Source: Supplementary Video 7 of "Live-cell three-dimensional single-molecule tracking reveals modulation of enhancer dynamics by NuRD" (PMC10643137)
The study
The authors track single molecules of the NuRD chromatin-remodelling complex in 3D in living mouse embryonic stem cells, with and without the linking subunit MBD3, and ask how the complex behaves on chromatin.

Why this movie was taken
It is an example of raw data from one cell, cropped from a larger field, with localisations and tracks superimposed. CHD4, the NuRD remodeller, carries a HaloTag at its C terminus and is sparsely labelled with the dye JF549 (grey). The cells are probably wild type for Mbd3; the caption does not say. A double-helix point spread function microscope makes each fluorophore appear as two puncta: their midpoint gives the x, y position and the angle between them gives depth. Coloured lines are computed tracks, one colour per trajectory. Exposure is 500 ms, chosen to blur out freely diffusing molecules so that mainly chromatin-bound ones are detected. Single panel; the clock runs 0 to 49.5 s over 100 frames, about 0.5 s apart. Scale bar 2 µm.

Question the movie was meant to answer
How do individual CHD4 molecules detected at this exposure move, if at all, over tens of seconds?

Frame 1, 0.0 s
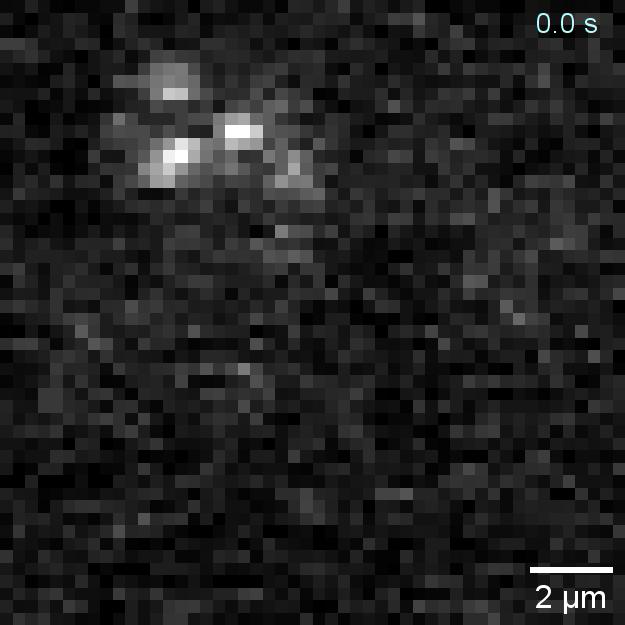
The system is the nucleus of a living mouse embryonic stem cell, where NuRD acts on chromatin to tune transcription. CHD4 is its ATP-driven nucleosome remodeller. From other work, MBD3 links CHD4 and its partner GATAD2 to the half of the complex that carries the histone deacetylases HDAC1/2, the MTA scaffolds and the RBBP histone chaperones. That link is loose: CHD4 also works outside NuRD, so a labelled CHD4 here is not certain to be in the full complex [PMC4942838]. CHD4 normally alternates between diffusing through the nucleoplasm and binding chromatin. A bound molecule can still move, because the chromatin fibre itself is jostled by thermal and ATP-dependent forces and is constrained by its neighbours. The experiment asks how far bound molecules travel, and whether that motion stays confined, over tens of seconds.

At the start, only a few CHD4 molecules are emitting in a compact patch of the field, where four main puncta stand about 1.6 µm from their nearest neighbours. Each molecule gives two puncta, so these probably represent two molecules, though the pairing is ambiguous. Their compact light after a 500 ms exposure suggests slow, probably chromatin-bound CHD4; freely diffusing copies would smear into the background. The dark remainder does not show that NuRD is absent: sparse labelling and limited focal depth hide most copies, and the edges may lie outside the nucleus. No track is drawn yet, so nothing can be said about motion.

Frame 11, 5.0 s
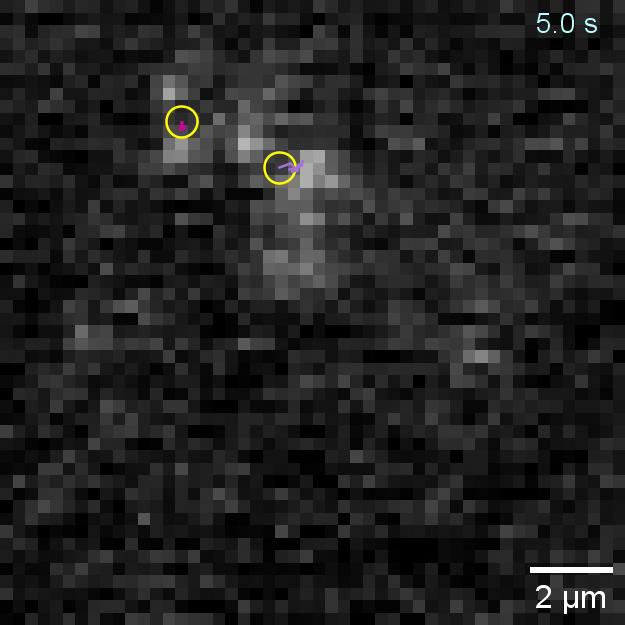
Two CHD4 molecules stay near where they began, as expected if each is held on a chromatin segment. The earlier pairing ambiguity is largely resolved: the software reads the four main puncta as two emitters about 2.6 µm apart, and the different angles of the pairs place them at different depths.

From 1.5 to 5.0 s, one molecule's track stays within about 0.2 µm, so its real movement may be little more than localisation error. The other wanders back and forth over about 0.6 µm, with no sustained direction. Its chromatin is probably more mobile, or less constrained by its neighbours, though a few seconds cannot establish that. Its longest visible excursion comes at the end, when diffuse light appears beside one punctum and could pull the computed midpoint. That haze is perhaps another CHD4 molecule moving or out of focus. The steadier pair is dimmer at 5.0 s while the wanderer's is about as bright as before; brightness fluctuates in both, so neither unbinding nor bleaching can be inferred.

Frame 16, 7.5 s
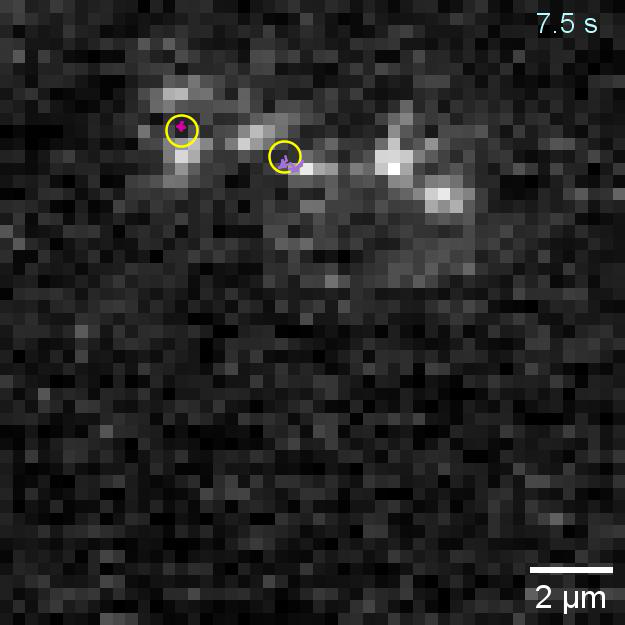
The two tracked CHD4 molecules are still held locally after about 6 s, as expected for remodellers riding on chromatin. The steadier one remains within about 0.2 µm. The other has settled around the spot it reached at 5.0 s, roughly 0.3 µm from its earlier cluster of positions, and its whole path still spans only about 0.6 µm. The neighbouring haze has largely faded while the molecule stayed there, which weakens my suggestion that stray light produced that excursion: its chromatin segment probably did shift, then kept jiggling nearby.

That haze brightened briefly around 5.5 s and was never localised, so it was perhaps a mobile or out-of-focus CHD4.

Between 7.0 and 7.5 s, a new pair of puncta appears about 3 µm from the second molecule, with the same 1.5 µm spacing as the other pairs, so it is probably one CHD4. It may have just bound chromatin, entered the focal depth or recovered from a dark dye state; without a track yet, these cannot be separated.

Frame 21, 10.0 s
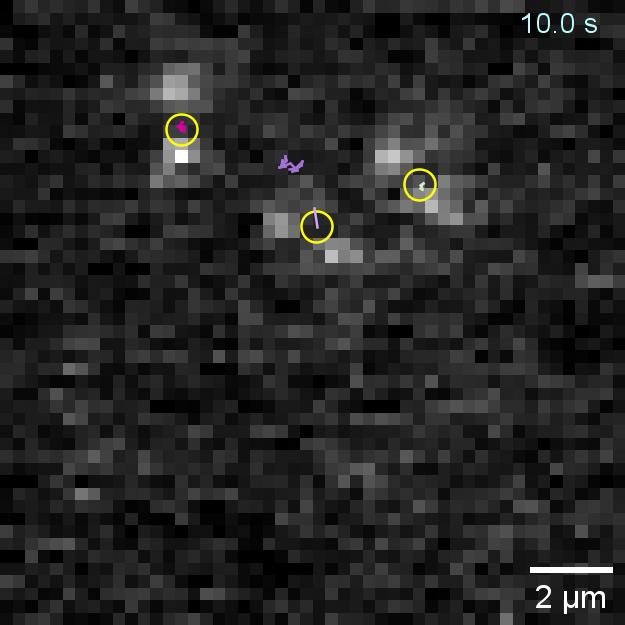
The three CHD4 molecules tracked earlier now behave differently. The steadiest is still held within about 0.2 µm after 8.5 s, and the newcomer from 7.5 s is confirmed as one emitter that has stayed within a similar range for 2 s. It is therefore probably chromatin-bound, though how it appeared remains open.

The more mobile CHD4 is last localised at 8.0 s, its pair fades by 8.5 s, and its track then stops. It may have unbound, bleached, blinked or left the focal depth.

Diffuse light appears beside its old site at 9.0 s and becomes a dim localised pair by 9.5 s, about 1.3 µm away, which shifts another 0.4 µm by 10.0 s. The pair's similar angle indicates a similar depth, so this could be the same CHD4 released and caught again nearby, or a chromatin segment making a large move. The software starts a new track, and sparse labelling does not exclude a second molecule. The latest step may partly reflect localisation error in a dim emitter.

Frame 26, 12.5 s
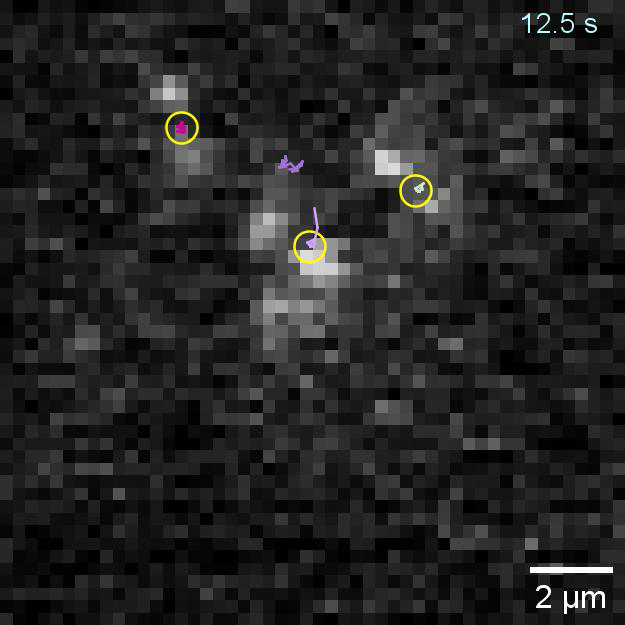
The third CHD4, first tracked at 9.5 s, now behaves like the other chromatin-bound molecules. Its track steps a further 0.5 µm or so by 10.5 s, then clusters within about 0.2 µm for 2 s, as expected if it is riding on one locally constrained chromatin segment. The drawn step probably overstates its motion: one punctum was dim and smeared around 10.5 to 11.5 s, and when the pair sharpens at 12.0 s its puncta lie close to their 10.0 s places. Its link to the CHD4 lost at 8.0 s remains open, since nothing has reappeared at the old site.

The steadiest CHD4 has now been held within about 0.2 µm of its mean position for 11 s, and the 7.5 s newcomer, still within a similar range, has lasted about 5 s, strengthening the case that it is bound.

Diffuse light beside the third molecule brightens at 12.5 s without being localised, perhaps a mobile or out-of-focus CHD4. It could bias that molecule's newest position.

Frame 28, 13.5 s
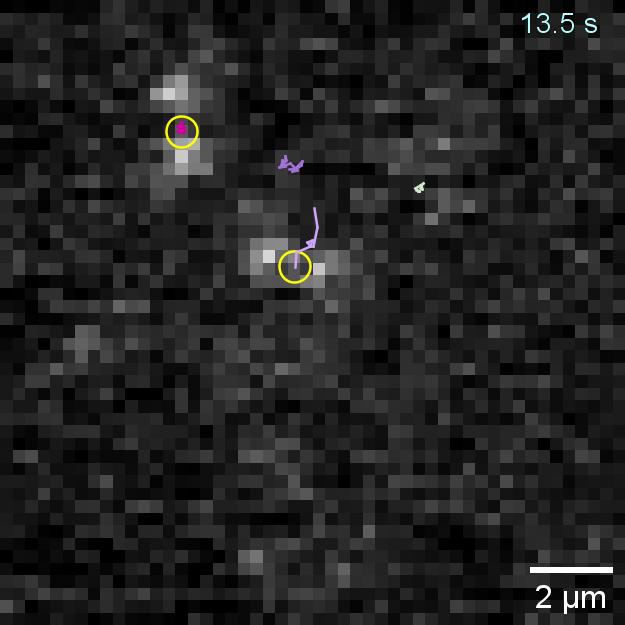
The CHD4 tracked since 9.5 s, which seemed confined, moves off: it shifts about 0.3 µm by 13.0 s and a similar distance by 13.5 s, ending about 0.6 µm from its 12.5 s position. So my reading of one constrained segment held only for about 2 s. Its pair also rotates progressively over these frames, suggesting a change in depth as well. The haze beside it fades while the displacement continues, so stray light is unlikely to explain it all. The puncta remain fairly compact, which favours CHD4 carried by a moving chromatin segment, or briefly released and recaptured nearby, over free diffusion. Emitter overlap remains possible.

The 7.5 s newcomer is last localised at 12.5 s. Its pair drops to faint patches by 13.0 s, ending about 5 s of restricted motion. This abrupt loss fits unbinding, bleaching or blinking, so 5 s is not a measured residence time. The steadiest CHD4 remains held within about 0.2 µm after roughly 12 s.

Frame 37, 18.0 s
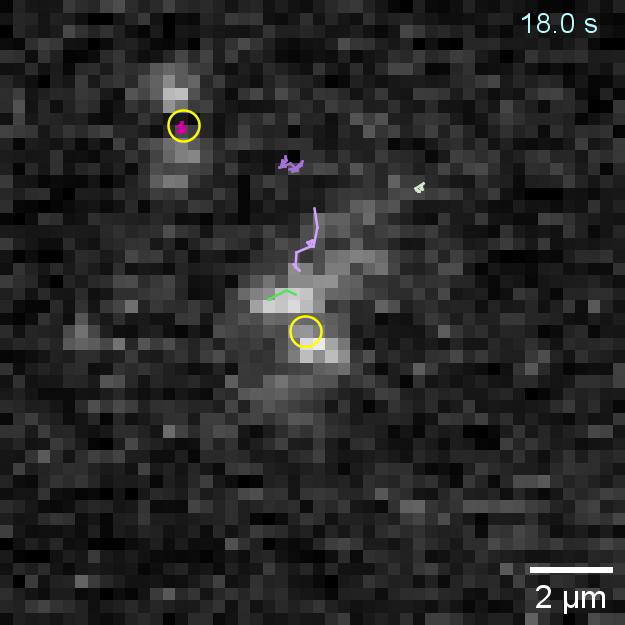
The CHD4 tracked since 9.5 s gives way to short, broken localisations, which look more like intermittent capture than stable holding. It is last localised at 14.5 s, with a dim, uneven pair localised about 1 µm away at 15.0 s. That new track shifts roughly 0.5 and then 0.3 µm by 16.5 s, then fades into faint patches. At 18.0 s a brighter pair is localised about 0.9 µm further on.

If this is one molecule, it has moved about 1.6 µm since 13.5 s, which weakens my chromatin-carried explanation: locally tethered chromatin usually moves less over seconds. Repeated release and recapture nearby is more plausible, but the software does not join these tracks and separate molecules could be appearing in turn. Extended diffuse light around the 18.0 s pair, perhaps from a mobile or out-of-focus CHD4, could also shift its midpoint.

By contrast, the steadiest CHD4 remains within about 0.2 µm of its mean position after 16.5 s of tracking despite fluctuating brightness, as expected for persistent binding to constrained chromatin.

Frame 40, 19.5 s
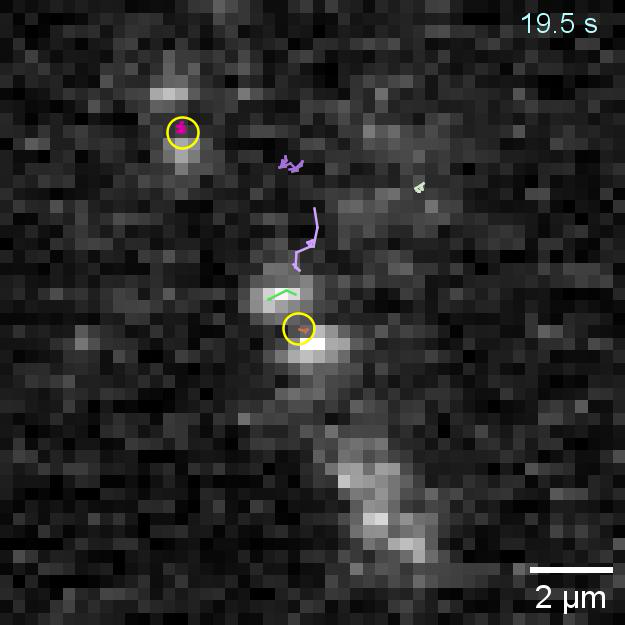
The CHD4 localised at 18.0 s is now being held: the software builds a track that stays within about 0.2 µm through 19.5 s, while its pair becomes more compact. Most of the haze toward the older tracks fades by 19.0 s without moving the midpoint appreciably, so my concern that it displaced the 18.0 s position now looks less likely. This fits capture on a locally constrained chromatin segment, although 1.5 s is short and the link to the earlier broken tracks remains open.

By 19.5 s, a streak of light about 3 µm long brightens nearly 5 µm from that molecule, after fainter haze in the same region at 18.5 and 19.0 s. It is never localised, so it is probably CHD4 diffusing during the exposure, the population this experiment blurs out; several molecules or out-of-focus light could also contribute.

The steadiest CHD4 remains within roughly 0.2 µm after 18 s of tracking, even as its pair dims at 19.5 s.

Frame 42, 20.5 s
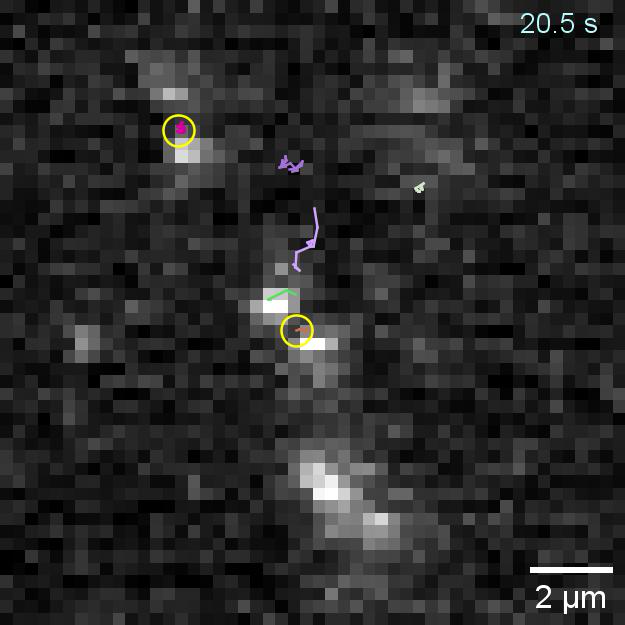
A CHD4 molecule that seemed to be diffusing is probably slowing, perhaps by engaging chromatin. By 20.0 s the long streak has given way to two more compact puncta about 1.4 µm apart, close to the spacing expected from one emitter, with their midpoint roughly 0.8 µm from the streak's centre. By 20.5 s the midpoint has shifted only about 0.2 µm, but the pair has rotated by about 25°, which suggests movement in depth, and light still smears between the puncta. This looks more like slow motion or transient contact than stable binding. The software has not localised it, and a second molecule replacing the first remains possible.

The CHD4 localised since 18.0 s stays within about 0.3 µm after 2.5 s, modestly strengthening the case for capture. The steadiest one has now been held within about 0.2 µm for 19 s; its pair brightens again at 20.0 s, so the dimming at 19.5 s was only fluctuation.

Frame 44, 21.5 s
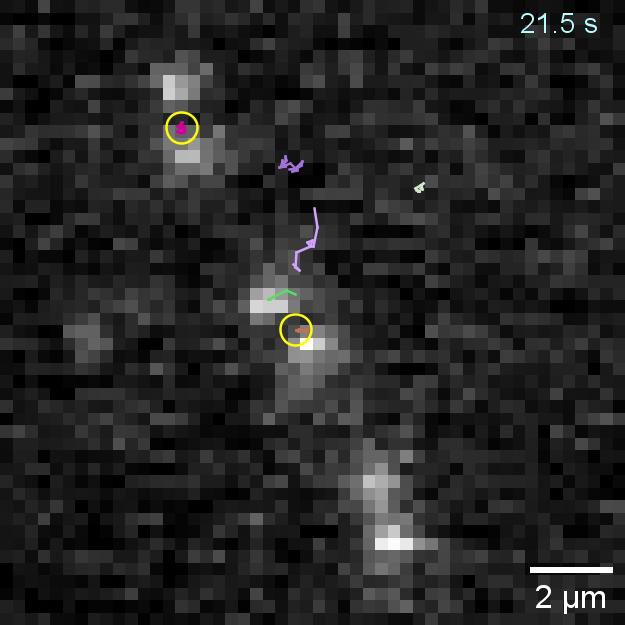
The CHD4 molecule that seemed to be settling keeps moving, so my suggestion that it was engaging chromatin now looks weaker. Its unlocalised pair shifts about 0.6 µm by 21.0 s and a further 0.3 µm by 21.5 s. The pair also rotates by roughly 35° over that second while keeping close to the spacing of one emitter, suggesting that the molecule changes depth as it moves. It is probably neither freely diffusing, which should smear it more completely, nor stably held; a series of brief chromatin contacts would fit, although a second molecule could be contributing.

By contrast, the CHD4 captured at 18.0 s moves less than 0.1 µm over this second, despite diffuse light beside it, extending its hold to 3.5 s. The steadiest molecule stays within about 0.2 µm after 20 s of tracking.

Faint patches about 1.4 µm from the lost newcomer's site vanish by 21.5 s without being localised, perhaps another CHD4 passing through.

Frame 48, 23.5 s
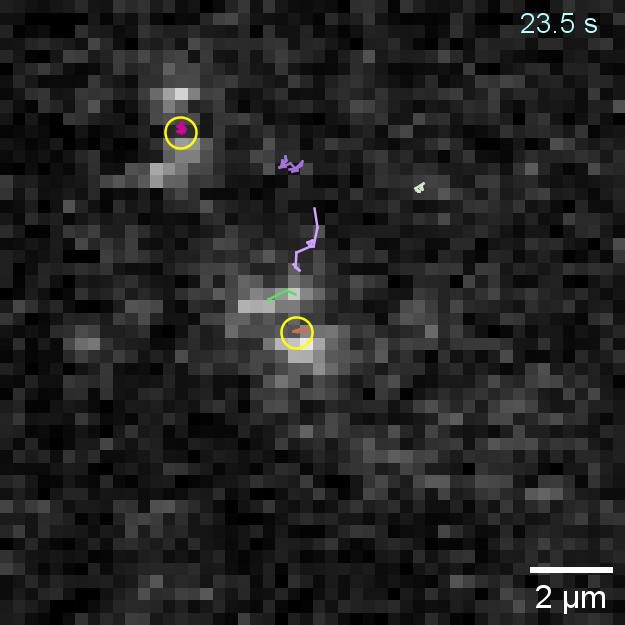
The CHD4 molecule that had been moving between apparent brief contacts now probably escapes into faster diffusion. Its unlocalised pair shifts about 0.5 µm and grows more diffuse by 22.0 s, then shifts more than 1 µm by 22.5 s with light smeared around it. By 23.0 s only faint, spread-out haze remains. Longer steps followed by dispersal fit release from chromatin, though the molecule may also have left the focal depth or bleached, and a second emitter is possible.

The CHD4 captured at 18.0 s has now been held for 5.5 s and moves less than 0.1 µm overall between 21.5 and 23.5 s, so its capture is now better supported. The steadiest molecule reaches 22 s of tracking; it shifts by only about 0.1 µm at 23.5 s, when light smears beside one punctum and could pull the midpoint.

About 5 µm from the captured molecule, a dim patch has flickered at the same spot since about 1 s, with a weaker partner about 1.5 µm away in the clearer frames. That is one emitter's spacing, so it is probably another CHD4 held on chromatin for more than 20 s, too faint to be localised.

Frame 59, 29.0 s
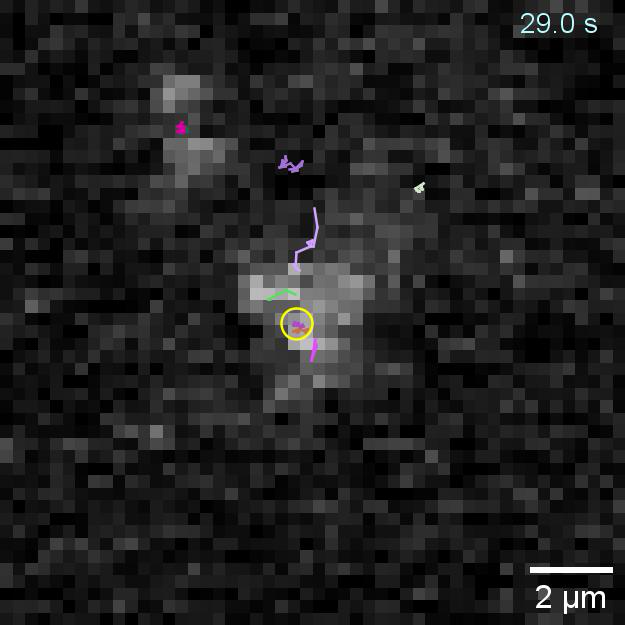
A second CHD4 molecule probably moves through the chromatin beside the one held since 18.0 s. At 26.0 s the software localises a second emitter about 0.4 µm away; it is about 0.9 µm away at 26.5 s and 0.75 µm away at 27.0 s, and its short track has stopped by 28.0 s. Diffuse light spreads nearly 3 µm from the held molecule at 26.5 to 27.0 s, then sharpens into unlocalised spots at 28.0 s and disperses by 29.0 s. That fits a mobile CHD4 making transient contacts, but overlapping puncta could be mispaired, so the second track may be partly artefact.

The held molecule's track breaks and restarts only about 0.15 µm away, after its pair dims at 24.5 s. This is probably the same CHD4 on the same chromatin segment, which would extend its hold to 11 s.

The steadiest CHD4 remains in place through 28.0 s, about 26.5 s after tracking began. It is not localised at 29.0 s, but a diffuse pair persists there, so it has not clearly unbound. The dim patch, in place since about 1 s, drops to background between 24.5 and 25.0 s. So abrupt an end after about 24 s fits one CHD4 molecule bleaching, blinking or unbinding.

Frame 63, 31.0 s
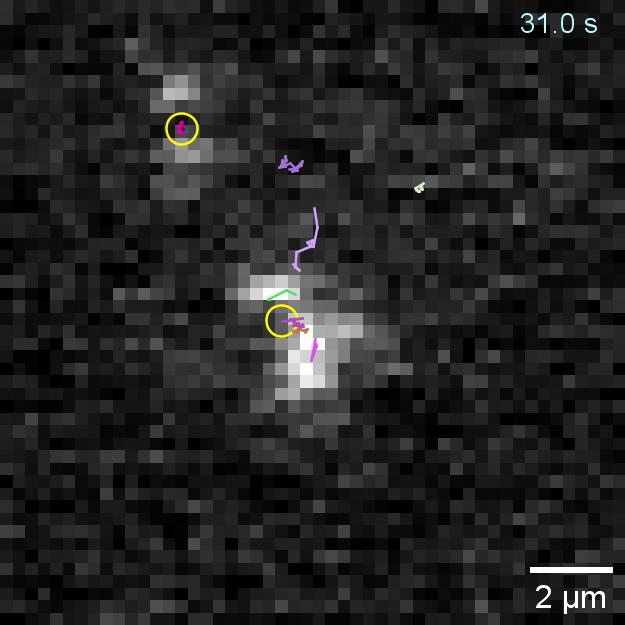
A mobile CHD4 probably keeps exploring the chromatin around the molecule held since 18.0 s. Diffuse light spreads to one side of the held molecule at 29.0 to 29.5 s, and largely fades there by 30.0 s. At 30.5 s it reaches more than 2 µm away on another side, then gathers into a bright, elongated patch beside one punctum at 31.0 s. The software localises no second emitter, so brief slowing near chromatin is only a guess, and several molecules could contribute.

The held molecule's midpoint now steps back and forth by about 0.2 to 0.3 µm per frame, spanning roughly 0.5 µm, more than before. Its far punctum stays close to one place while the other is distorted by the neighbouring light, so much of this motion may be localisation bias rather than loosened chromatin. If it is the same molecule, its hold reaches 13 s.

The steadiest CHD4 is localised again at 30.5 and 31.0 s, within 0.1 µm of its old position. Its pair remained visible throughout, so the gap was probably failed detection, not unbinding, and its hold extends to about 29.5 s.

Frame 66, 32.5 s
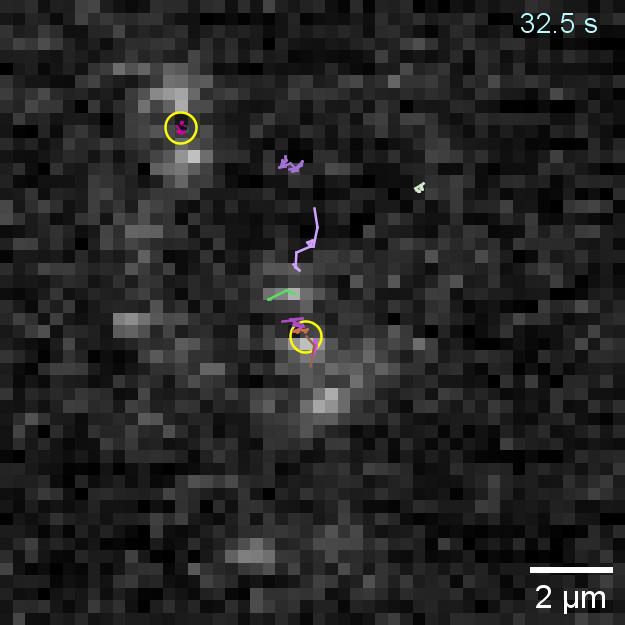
The CHD4 molecule held since 18.0 s dims sharply but probably stays bound. Its bright pair at 31.5 s falls to a third to two-thirds of that brightness at 32.0 and 32.5 s, yet one punctum stays at the same place and weak light remains at the other. If the earlier tracks were all this molecule, its hold reaches about 14.5 s. The drop could be ordinary dye fluctuation, or a second, overlapping CHD4 moving off.

The software instead marks a position about 1.3 µm away at 31.5 s, within an elongated patch of light, while the original pair is still present. That point is therefore probably a mispairing or a second CHD4, rather than the held molecule jumping. The new track then shifts about 0.5 and 0.3 µm back toward the old site among dim, smeared spots, perhaps a mobile CHD4, though these steps are weak evidence of real motion.

The steadiest CHD4 remains within about 0.2 µm of its mean position after roughly 31 s, despite its fluctuating light, so it remains the clearest case of stable binding to constrained chromatin.

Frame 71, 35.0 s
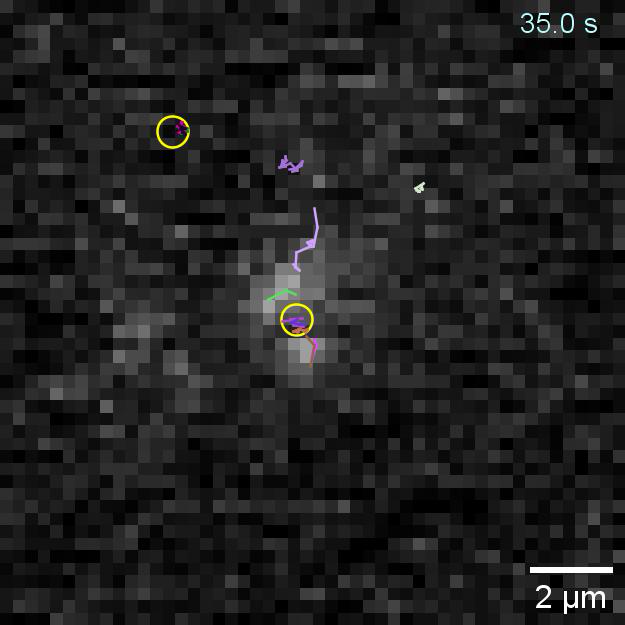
The CHD4 held since 18.0 s is localised again, consistent with one continuous stay. From 33.5 to 35.0 s its position lies within roughly 0.3 µm of the old site, and its midpoint wanders only about 0.35 µm. One of its puncta was never lost while it was dim, so the gap is probably missed detection; if it is one molecule, its hold reaches 17 s. Replacement by another CHD4 on the same chromatin is less likely but possible. An extended patch beside this site at 33.0 s is gone by 33.5 s, which fits a mobile CHD4 passing or leaving focus.

The steadiest CHD4 stays bright and in place through 34.0 s, dims at 34.5 s and is indistinguishable from background by 35.0 s. It was tracked for 33 s and its pair was already visible in the first frame, so it was present for about 34 s. Its last marked position is only 0.2 µm away but has no pair beneath it, so that step is not evidence of motion. Bleaching, blinking and unbinding all remain possible.

A dim, unlocalised pair about 3.4 µm from the held molecule has stood in place since about 32 s, so another CHD4 has perhaps just engaged chromatin there.

